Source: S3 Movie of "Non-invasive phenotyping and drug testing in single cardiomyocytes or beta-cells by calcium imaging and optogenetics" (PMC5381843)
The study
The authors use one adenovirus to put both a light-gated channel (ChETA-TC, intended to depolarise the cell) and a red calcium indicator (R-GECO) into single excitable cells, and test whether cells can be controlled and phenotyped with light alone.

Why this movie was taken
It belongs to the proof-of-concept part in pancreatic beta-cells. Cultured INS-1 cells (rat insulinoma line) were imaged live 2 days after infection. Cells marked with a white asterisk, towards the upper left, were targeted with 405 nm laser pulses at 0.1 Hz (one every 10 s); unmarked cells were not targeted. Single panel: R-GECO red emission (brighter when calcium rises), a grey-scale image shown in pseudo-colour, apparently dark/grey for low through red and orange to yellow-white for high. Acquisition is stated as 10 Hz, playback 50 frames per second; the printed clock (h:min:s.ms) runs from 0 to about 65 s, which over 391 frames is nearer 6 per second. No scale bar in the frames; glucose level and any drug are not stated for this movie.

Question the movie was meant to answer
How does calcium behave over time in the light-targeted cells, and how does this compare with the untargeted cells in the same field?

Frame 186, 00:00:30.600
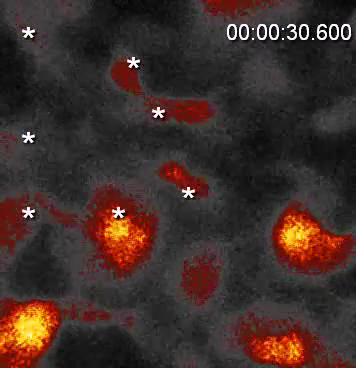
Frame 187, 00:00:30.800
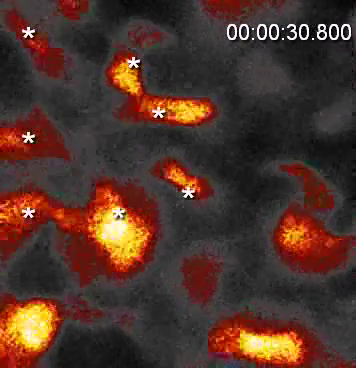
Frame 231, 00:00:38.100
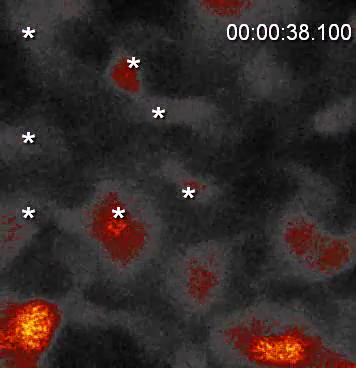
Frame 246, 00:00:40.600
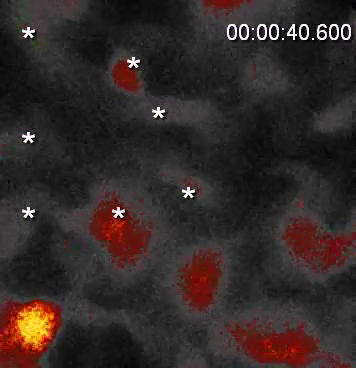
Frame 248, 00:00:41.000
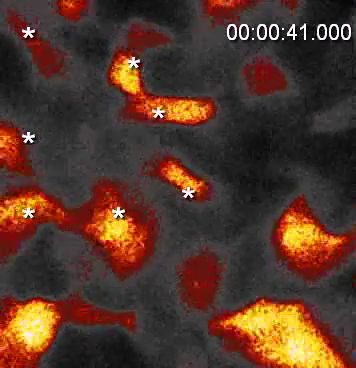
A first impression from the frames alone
The crescent may keep its own rhythm of about 8 s that pulse-evoked firing does not reset. Leaving out pulse-locked events, the crescent's left cell fires near 30.3, 38.5, 47.5, 55.5 and 63.8 s, at intervals of about 8 to 9 s. It also fires with the pulses near 40.8, 50.4 and 60.3 s, yet the next spontaneous event still comes about 8 to 9 s after the previous spontaneous one. This resembles a parasystolic pacemaker, in which an extra calcium transient neither delays nor advances the clock. A simple membrane oscillator would normally be reset by a spike. A slower variable, such as metabolic, KATP, store or cAMP cycling, could hold the phase; that is a guess. Before 30 s the pattern is looser: strong events near 0.8, 9.5, 16.5 and 26 s are broadly similar in spacing, but smaller events near 8, 10.3 and 12 s do not fit. The pattern was picked out after viewing and rests on four intervals.

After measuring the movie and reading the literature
One beat of the crescent's clock was neighbours'
The proposed eight-second clock in one untargeted insulin-producing cell rests on five flashes, one of which (near 47 seconds) comes mainly from overlapping neighbours, and the remaining flashes are too few to show whether light pulses reset the cell.

What cannot be tested comes first: whether pulses reset this cell. That needs many pulses at different phases and a rhythm recorded without pulses. The movie offers one cell, five pulses and 65 seconds.

What can be tested is whether the five flashes behind the proposed eight-second clock belong to the same cell. Four of five do: 30.1, 38.3, 55.5 and 63.8 s. The cell also rises with four of five pulses; at the fifth it had already begun to fire about half a second earlier and simply decayed.

The flash near 47 s is different. It begins in the tail, middle body and right lobe of the crescent. Its map matches an earlier right/tail flash (0.93) and not the left cell (0.37; strong left events 0.92-0.99). A second test used only the fine texture of the left half, with no assumption about the neighbours: the left-cell slope was 0.02, against 0.63-1.22 in 11 of 11 strong left events and about zero in three of three neighbour-only events. An injected copy of the smallest strong event was recovered.

Some measurements point the other way. The left core still brightens at 47 s, by 110 units against 262 or more in strong events, and stray light is higher on the left side than below the crescent. A quarter-size event would pass almost unseen. A weak left-cell event may therefore lie beneath.

With no strong beat there, the intervals are 8.2, 17.2 and 8.3 s. The four events still fit an 8.46 s grid with a gap (p 0.005), but four of the eight strong spontaneous events, including 25.8 s after pulsing began, are out of phase. All eight give p about 0.10. Simulated irregular cells that do reset produce a run this regular somewhere in 2-8% of trains, though in under 0.5% if the window had been fixed beforehand. A 4.2 s grid also fits when searched for.

Irregular firing is the simplest account and agrees with the paper's description of untargeted cells as random. Its Fig 5 and Table 3 do not analyse their timing; S7 Fig could not be viewed. The two other movies are single paced cardiomyocytes. The proper experiment, a phase-response curve with light, exists for cardiomyocyte spheroids; my searches found none for INS-1 cells. Mechanism is untested throughout, and nothing here extends beyond this one cell.

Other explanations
1. Protected clock near 8.4 s with a strong, a weak or a skipped beat at 47 s. FOR: 4 of 4 own events after 29 s aligned; residual left-side light at 47.3 s. AGAINST: 4 of 8 strong spontaneous events out of phase, including 25.8 s after pulsing began. About 6%.
2. Clock near 4.2 s with many skipped beats. FOR: six events from 21.5 s give R 0.987, p 0.003; all nine R 0.82, p 0.04. AGAINST: period and window found by searching; 21.5 s is 0.7 s after a pulse-evoked rise; without it the whole-movie set gives p 0.12. About 5%.
3. Each event, evoked or not, restarts a noisy wait. Waits after the pulses are 5.2 s (50.3 to 55.5) and 3.5 s (60.3 to 63.8), with none seen before the next pulse after 40.8 s. Not distinguishable here from memoryless firing; included in the best explanation.
4. A weak left-cell event at 47-49 s together with the neighbours, without any clock. FOR: core rise 110 and left-side excess. AGAINST: slope 0.02 and no separate fast onset. About 9%.
5. Display or frame artefact. AGAINST: no duplicate frames; pulses return about every 10 s on the clock. About 2%.

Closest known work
Nearest opened for the cells: PMC5381843 (source), same movie; already calls untargeted firing random, which fits the corrected trace. What it does not do is separate overlapping cells or test phase.
Nearest opened for the idea: PMC12900431 (passages read): optogenetic phase-response curves in beating human cardiomyocyte spheroids, and a modulated parasystole model; it has the curve that is missing here. Different cell type, many stimulus phases, and there stimuli do reset the rhythm.
PMC5031557 (passages read): pacemaker-like beta-cells in intact islets; coupled tissue, and no pulse-phase test in the passages read.
PMC8682964 (passages read): slow calcium and metabolic variables in beta-cell bursting; models, no pulse-reset data in those passages.
PMC5767697 (abstract only): light-activated beta-cells affect neighbours through gap junctions.
What is left as new: nothing established; only a correction of which cell fired at 47 s.

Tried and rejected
2-part NMF assigns some 47 s signal to the left part; 3 and 4 parts move it to a diagonal middle component. I first argued that spill scaled from the 15.3 s event explains all of the 26.6-unit far-left rise; the independent spill check found more light on the left-cell side than below, so that argument is withdrawn as complete. Rhythm p for the claimed five (0.00075) is set aside because one event is not securely the cell's. Two other busy untargeted cells (bottom right, bottom left) had intervals of 0.5-7.5 s, so no phase could be defined. Intensity is an ordered colour index, not calibrated; some clock times are interpolated (about 0.1 s).

